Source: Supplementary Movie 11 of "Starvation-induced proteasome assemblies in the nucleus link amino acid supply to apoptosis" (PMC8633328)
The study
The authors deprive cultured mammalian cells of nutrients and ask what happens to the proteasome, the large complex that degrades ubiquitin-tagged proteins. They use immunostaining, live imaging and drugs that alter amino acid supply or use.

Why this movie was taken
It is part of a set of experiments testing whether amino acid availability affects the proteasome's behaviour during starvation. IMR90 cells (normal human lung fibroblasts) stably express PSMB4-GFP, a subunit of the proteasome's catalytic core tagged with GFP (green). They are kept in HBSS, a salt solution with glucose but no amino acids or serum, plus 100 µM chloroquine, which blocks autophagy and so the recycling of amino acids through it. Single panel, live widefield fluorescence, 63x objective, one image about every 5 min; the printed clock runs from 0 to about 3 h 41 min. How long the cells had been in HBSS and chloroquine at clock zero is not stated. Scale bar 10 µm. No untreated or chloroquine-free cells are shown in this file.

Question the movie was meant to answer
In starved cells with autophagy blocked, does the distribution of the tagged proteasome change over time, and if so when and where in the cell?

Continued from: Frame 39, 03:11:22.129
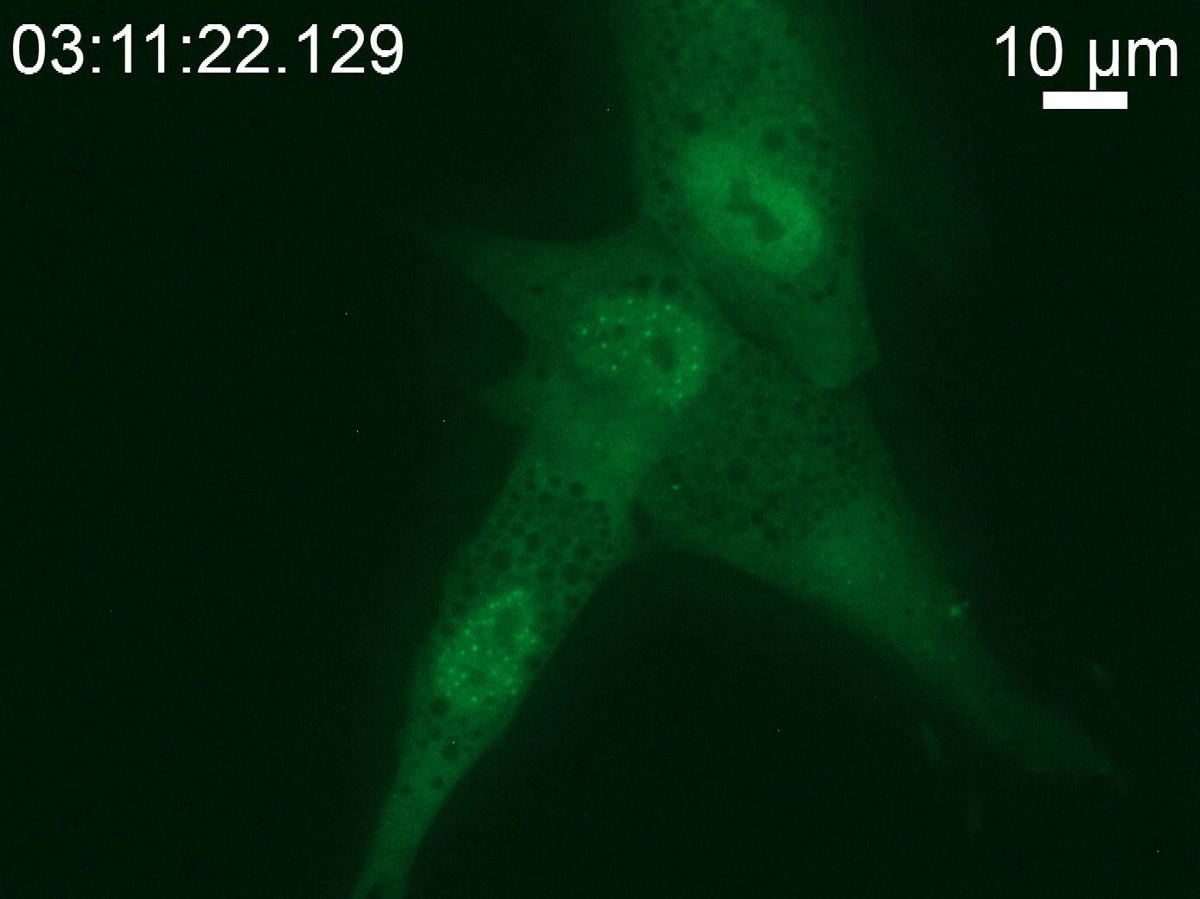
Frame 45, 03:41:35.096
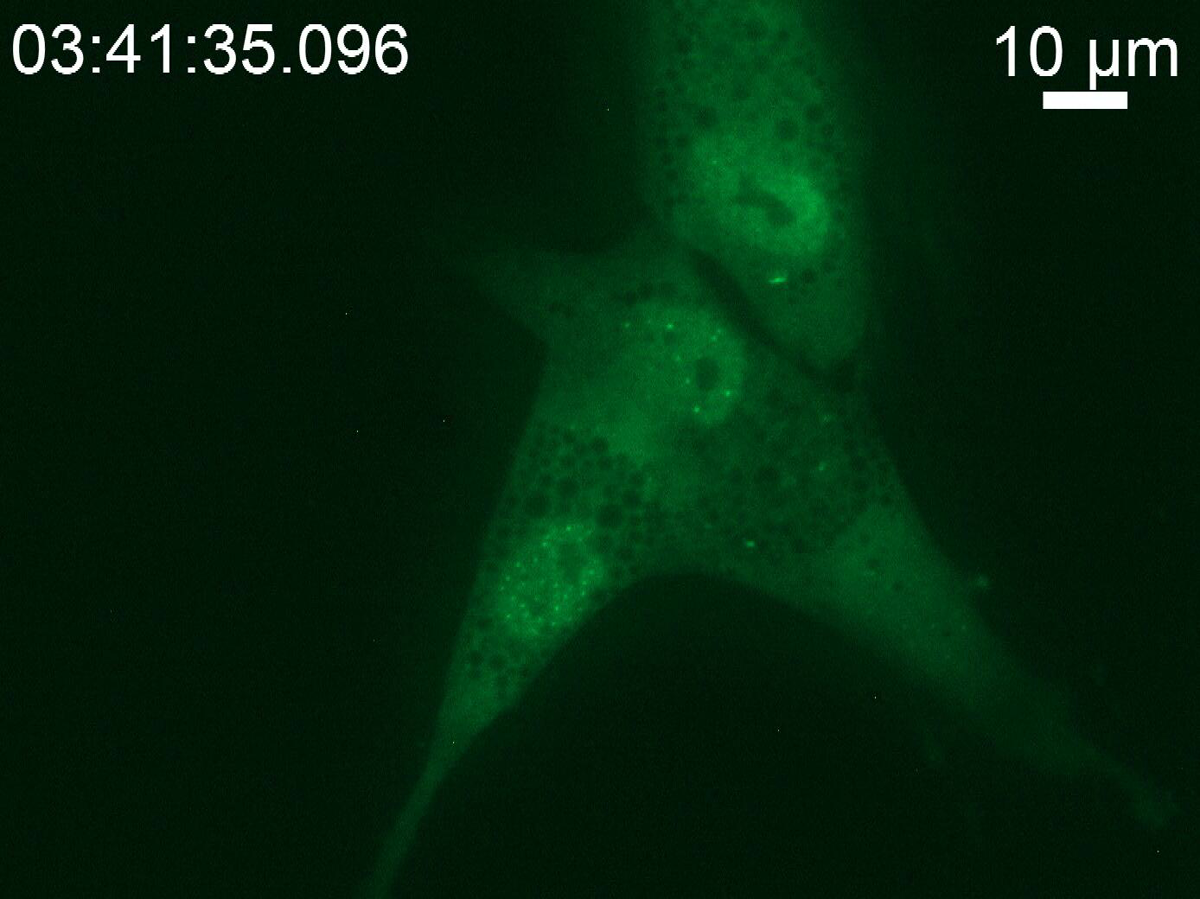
The left and third fibroblasts keep their nuclear proteasome foci to the end, still without obvious coarsening. The third nucleus carries about two dozen visible PSMB4-GFP points forward another 11 µm while its rear thins to a narrow tail. The left nucleus shows fewer points in its trailing half, but the third cell's advancing front now lies across that region and veils it with out-of-focus signal, so masking, perhaps with tilt, is likelier than dissolution. The right nucleus shows faint mottling and at most an isolated point.

The right cell gains a bright cytoplasmic speck below its nucleus, visible from about 3 h 21 and persistent thereafter; a few others lie among the left cell's vesicles. Their irregular shapes differ from the round nuclear foci. They may be proteasomes in undegraded lysosomal cargo, aggregates or autofluorescent material; no marker distinguishes these.

The cleft beside the right cell reopens, so motility continues. Overall, at least two of three nuclei redistribute proteasomes into lasting foci, starting after about 1 h 15 in one, and the third of them showed points at 2 h 31. Foci therefore form with chloroquine present, as expected if blocked autophagy deepens amino acid shortage, but this movie alone cannot separate that from drug or imaging stress.

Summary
Proteasomes break ubiquitin-tagged proteins into peptides that can be recycled to amino acids. These fibroblasts lack external amino acids, and chloroquine should block lysosomal recycling. At first PSMB4-GFP is diffuse in the cytoplasm, more concentrated in the nucleoplasm and excluded from presumed nucleoli. By 35-40 min proteasome-excluding vesicles accumulate, and they later enlarge into foam, probably as chloroquine swells acidic compartments. The left nucleus gathers proteasomes into small foci from about 1 h 15, clearly by 1 h 40. The third nucleus shows tentative foci at 2 h 05-2 h 10 and many lasting ones from about 2 h 25. Both keep their foci to 3 h 41 without obvious coarsening, while much signal stays diffuse. The right nucleus looks diffuse in most frames, but shows about nine points at 2 h 31, when focus is probably best. All three cells keep remodelling and migrating, so foci form in motile cells. Nuclear assembly with ubiquitin chains and RAD23B, known from other work on amino acid starvation (PMC13465156), is a plausible mechanism, but the movie does not test it.

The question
Yes, the distribution changes: in at least two of three cells, proteasomes move from a diffuse nuclear pattern into many nucleoplasmic foci, and probably in the right cell too. The frames at 0 and 40 min show no distinct foci; 1 h 40 shows them in the left nucleus, 2 h 41 in the left and third, and 3 h 41 in both still. Cytoplasmic proteasomes stay mostly diffuse, apart from a few specks. The movie answers when and where clearly for the left cell, less precisely for the third, whose nucleus was partly hidden or blurred early on, and poorly for the right. It does not show the cause, because controls are absent. Companion movies help: in HBSS without chloroquine (Movie 1), nuclear foci also form, about 2 h into starvation, so chloroquine is not required; adding non-essential amino acids (Movie 12) is followed by loss of most foci within about 2 min in one cell. The authors' description says chloroquine accelerates foci; an unknown time in treatment at clock zero prevents testing that here.

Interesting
The right nucleus's points stand out in one frame, at 2 h 31, when the left nucleus's foci also double in contrast. Either focus hid small foci at other times or they assembled briefly; the first is likelier. Cells may still differ, since one nucleus in Movie 1 stays without visible foci for 4 h although its nucleoli are sharp. Confidence is moderate; take confocal stacks and count foci per nucleus.

Nucleoli become more compact in both the left and right cells. The left one shortens from about 5.8 to 4.2 µm between 40 min and 3 h 41, and the winding right one from about 12.6 to 9.2 µm. Reduced ribosomal RNA synthesis in starvation could explain this, but so could changes in nuclear shape or rotation. Confidence is low; image a nucleolar marker in 3D and measure rRNA synthesis.

Irregular bright specks appear late, one below the right nucleus from about 3 h 21 and others among the left cell's vesicles. They could be proteasomes trapped in lysosomes, aggregates or autofluorescence. The specks are real, but their identity is uncertain; test with LAMP1, LC3 and ubiquitin markers, untagged cells and autophagy-deficient cells.

